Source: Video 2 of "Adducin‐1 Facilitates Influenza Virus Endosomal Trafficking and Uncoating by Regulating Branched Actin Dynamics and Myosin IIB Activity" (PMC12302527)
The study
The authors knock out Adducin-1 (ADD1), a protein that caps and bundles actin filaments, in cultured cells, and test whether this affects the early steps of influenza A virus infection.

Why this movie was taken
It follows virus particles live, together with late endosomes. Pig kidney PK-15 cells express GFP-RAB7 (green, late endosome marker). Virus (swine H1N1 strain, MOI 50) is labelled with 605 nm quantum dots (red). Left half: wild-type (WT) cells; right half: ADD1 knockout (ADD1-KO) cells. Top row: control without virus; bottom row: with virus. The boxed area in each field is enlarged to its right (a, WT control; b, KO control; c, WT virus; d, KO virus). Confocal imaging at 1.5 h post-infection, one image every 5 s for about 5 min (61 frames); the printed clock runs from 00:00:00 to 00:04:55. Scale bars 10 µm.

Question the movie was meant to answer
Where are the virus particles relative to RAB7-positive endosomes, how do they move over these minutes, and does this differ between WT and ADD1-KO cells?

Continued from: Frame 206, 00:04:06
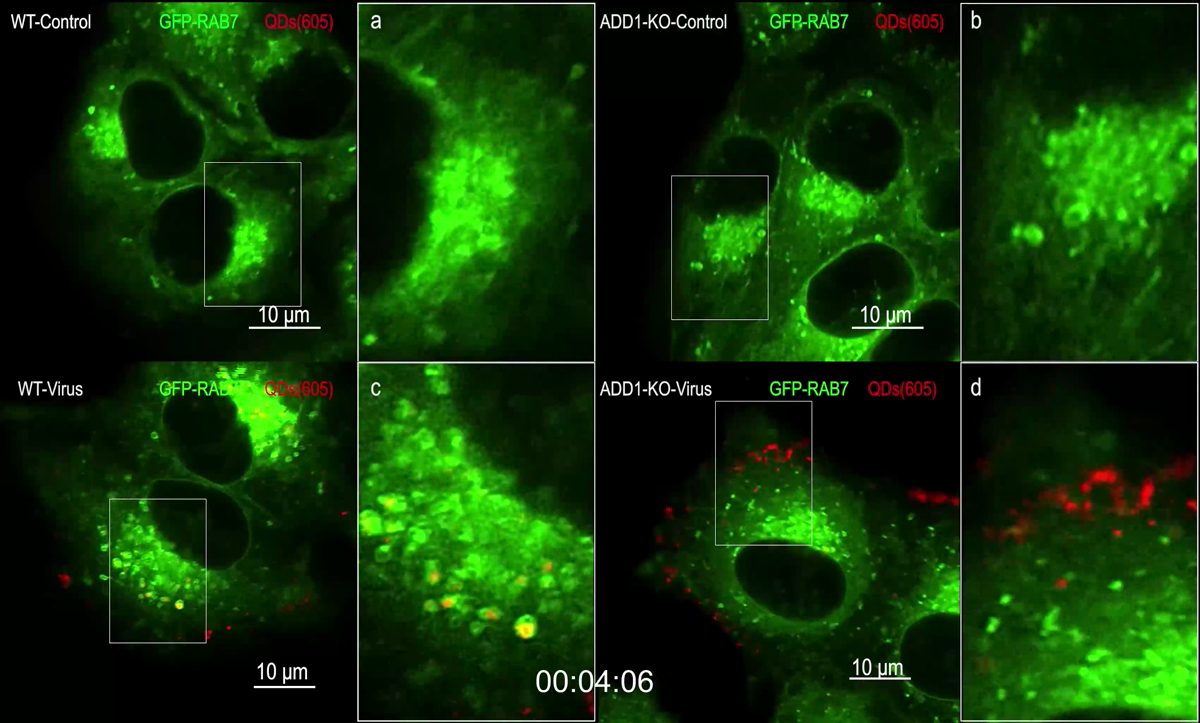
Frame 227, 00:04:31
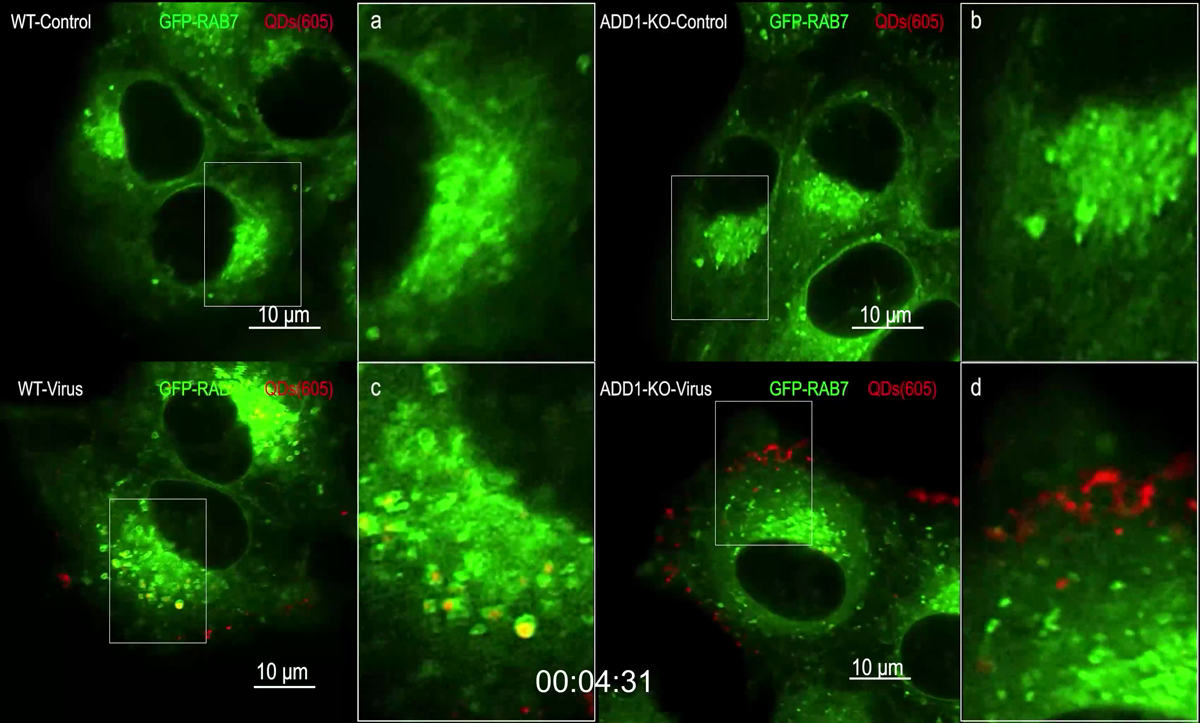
Virus and RAB7 move together in the ADD1-KO cell, but not inward. At the margin a quantum-dot patch and the RAB7 spot overlapping it leave the rest of the clump and travel about 1 µm along the edge, keeping centres within about 0.3 µm of each other. Joint movement makes a shared compartment more likely than overlap in depth, so some knockout virus probably does reach a RAB7-positive structure near the surface. The other clumps do not advance, and the lone particle holds its place, with its RAB7 neighbour now about 0.9 µm away. In the infected WT cell, virus-loaded endosomes stay parked with their label.

In the uninfected knockout, the straight RAB7 strand is still clear at 04:12, ending about 2.5 µm farther from the cluster than when it appeared, and is gone by 04:17, so it lasted roughly 30 s. The smaller body beside the vacuole and its attached neighbour look like one by 04:12, a ring reopens by 04:17–04:22, and the body is angular by 04:31; a tethered pair turning in depth explains this at least as well as fusion. The vacuole itself draws out to a point away from the cluster.

In the uninfected WT cell, the short strand at the nuclear edge lengthens from about 04:21 into a faint beaded line some 4–5 µm long that reaches the cluster, a tubule or vesicles in file. The endosome at the tail's end steps back about 0.7 µm by 04:12, then stays.

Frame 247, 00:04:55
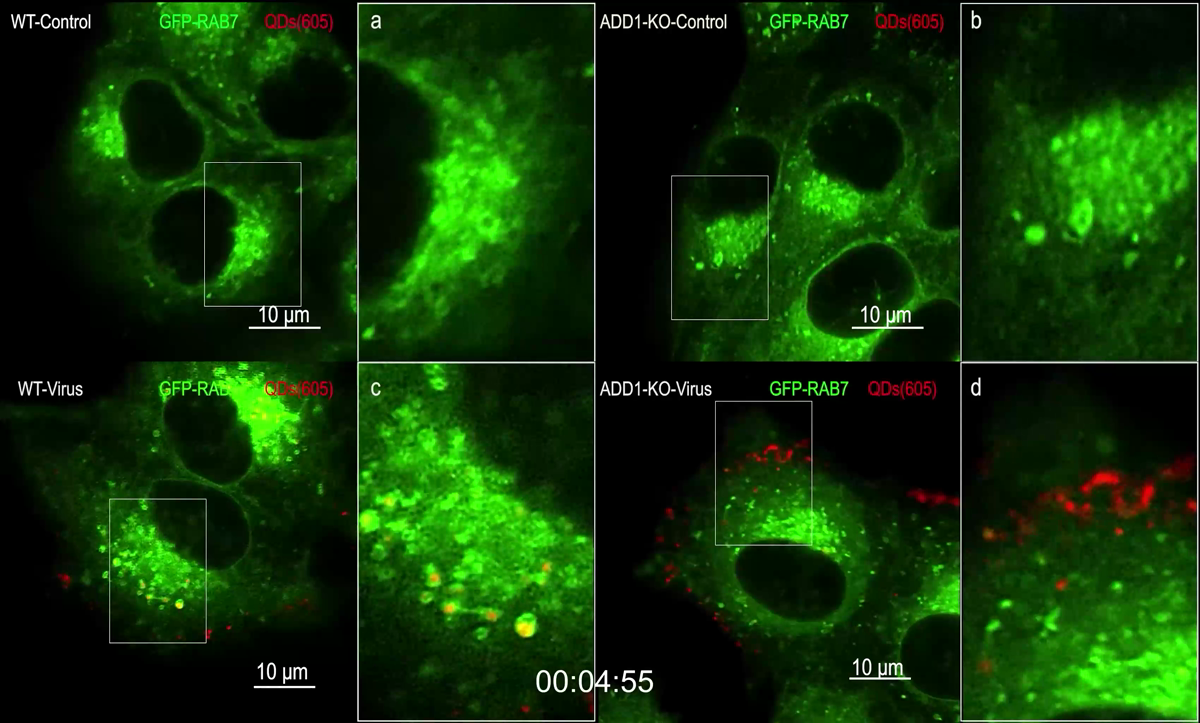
Late endosomes extend fine RAB7-positive extensions in both genotypes as the recording ends. In the uninfected knockout, the drawn-out vacuole at the cluster's edge sends a thin tail about 2 µm outward at 04:40–04:44 and has lost it by 04:46, then shows an open ring by 04:55. This supports a short-lived tubule, probably pulled along a microtubule, so tubulation does not require ADD1. Small RAB7 bodies also become distinct beyond the cluster, by moving outward or entering focus. In the uninfected WT cell, the strand between nuclear edge and cluster thickens, and a bright RAB7 body stands at its outer end from about 04:36 to 04:50.

In the infected WT cell, a thin RAB7 strand again lies between virus-loaded endosomes by 04:50–04:55, either a tubule or aligned vesicles. Their cargo otherwise stays parked.

In the ADD1-KO cell, the marginal patch with overlapping RAB7 creeps on along the edge, both signals still together, without turning inward. The lone particle ends about 1.6 µm from where it began, mostly sideways and perhaps 0.7 µm nearer the nucleus, at no more than 0.3 µm per 5 s and with no RAB7 ring. Nearly five minutes of this confinement beside mobile endosomes supports a failure to leave the periphery, mostly before stable RAB7 association, though one field per condition cannot show how general it is.

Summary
Influenza A virus must cross the actin-rich cortex inside endosomes that later acquire RAB7 and acidify, triggering fusion (known from other work). In the infected WT cell, this delivery had largely happened before recording. From 00:00:00, quantum-dot label sits in or against RAB7-ringed endosomes at the edge of the perinuclear cluster, where they jostle but stay parked with their cargo through 00:04:55; the brightest ends within about 0.3 µm of its start. In the ADD1-KO cell, virus stays in clumps along the margin. A lone particle inside them, visible throughout, drifts only 1.6 µm in five minutes, mostly sideways. Most knockout virus lacks RAB7, but contacts occur: a RAB7 vesicle abuts the lone particle at 01:54–02:18, a fainter one overlaps it at about 02:43–03:42, and a marginal patch moves along the edge together with a RAB7 spot from about 04:12. None visibly travels to the perinuclear cluster.

Late endosomes remain dynamic without ADD1: paired vacuoles pivot around 01:19, a straight strand shifts outward at 03:46–04:12, and a thin tail extends and disappears at 04:40–04:46. WT control endosomes make short runs of 1–3 µm (01:10–01:24, 02:31–02:34, 02:52–03:07). The knockout defect therefore probably lies mainly before stable RAB7 association, at the surface or in cortical vesicles, or in leaving the cortex afterwards, rather than in a general arrest of late endosomes. In the study's companion movies, knockout virus at the margin partly overlaps RAB5 spots (Supplemental Video 1) and sits among dense F-actin (Supplemental Video 7), which suggests that some is internalised but held there.

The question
The movie answers this partly. Location differs clearly in the fields shown: WT virus is largely associated with perinuclear RAB7 endosomes, while ADD1-KO virus is mostly peripheral and RAB7-negative, with a few contacts (00:00:00, 02:27, 04:55). Some WT particles also remain peripheral. Movement differs less than location: WT cargo mostly jostles in place with its endosomes, and knockout virus shifts locally, at most about 0.3 µm per 5 s for the lone particle, without a directed inward run (00:00:00, 01:19, 03:46, 04:55). WT delivery itself was not captured, so transport speeds cannot be compared. One field per condition, no membrane or early-endosome marker and a single optical plane leave the exact blocked step, its generality and viral fusion unresolved.

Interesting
1. Arched virus clumps. Knockout virus keeps an arch-and-spot pattern at the margin (01:58–04:55). It could line ruffles or unclosed uptake cups, or simply be aggregated. The pattern is clear but its cause uncertain. Label membrane and F-actin, quench surface quantum dots, and re-express ADD1 with or without actin-capping activity.

2. RAB7 contact without delivery. Knockout virus can touch RAB7 structures for 20 s to about a minute, and one patch moves with RAB7 along the edge (04:12–04:55), yet none goes inward. Contact is fairly certain; shared membrane is not. Use fast 3D imaging with RAB5 and RAB7 together, and test whether these compartments are acidic and carry dynein.

3. Contact without proven fusion. Large RAB7 vacuoles in the uninfected knockout touch, separate and pivot with a wall between them (00:15–01:19); the surviving ring never enlarges afterwards (to 02:48). This could mean tethering with delayed fusion. Contact is fairly certain; an ADD1 effect is not. Use a content-mixing assay across many WT and knockout cells.

4. Prominent rings in infected WT. RAB7 rings look larger and more numerous than in uninfected WT, and those carrying virus sit mainly at the cluster's outer edge. Viral cargo or uptake might enlarge and position them, but cell variation, focus or the separately adjusted panel brightness is plausible; confidence is low. Measure ring size and position against virus load, with free quantum dots and inactivated virus as controls.

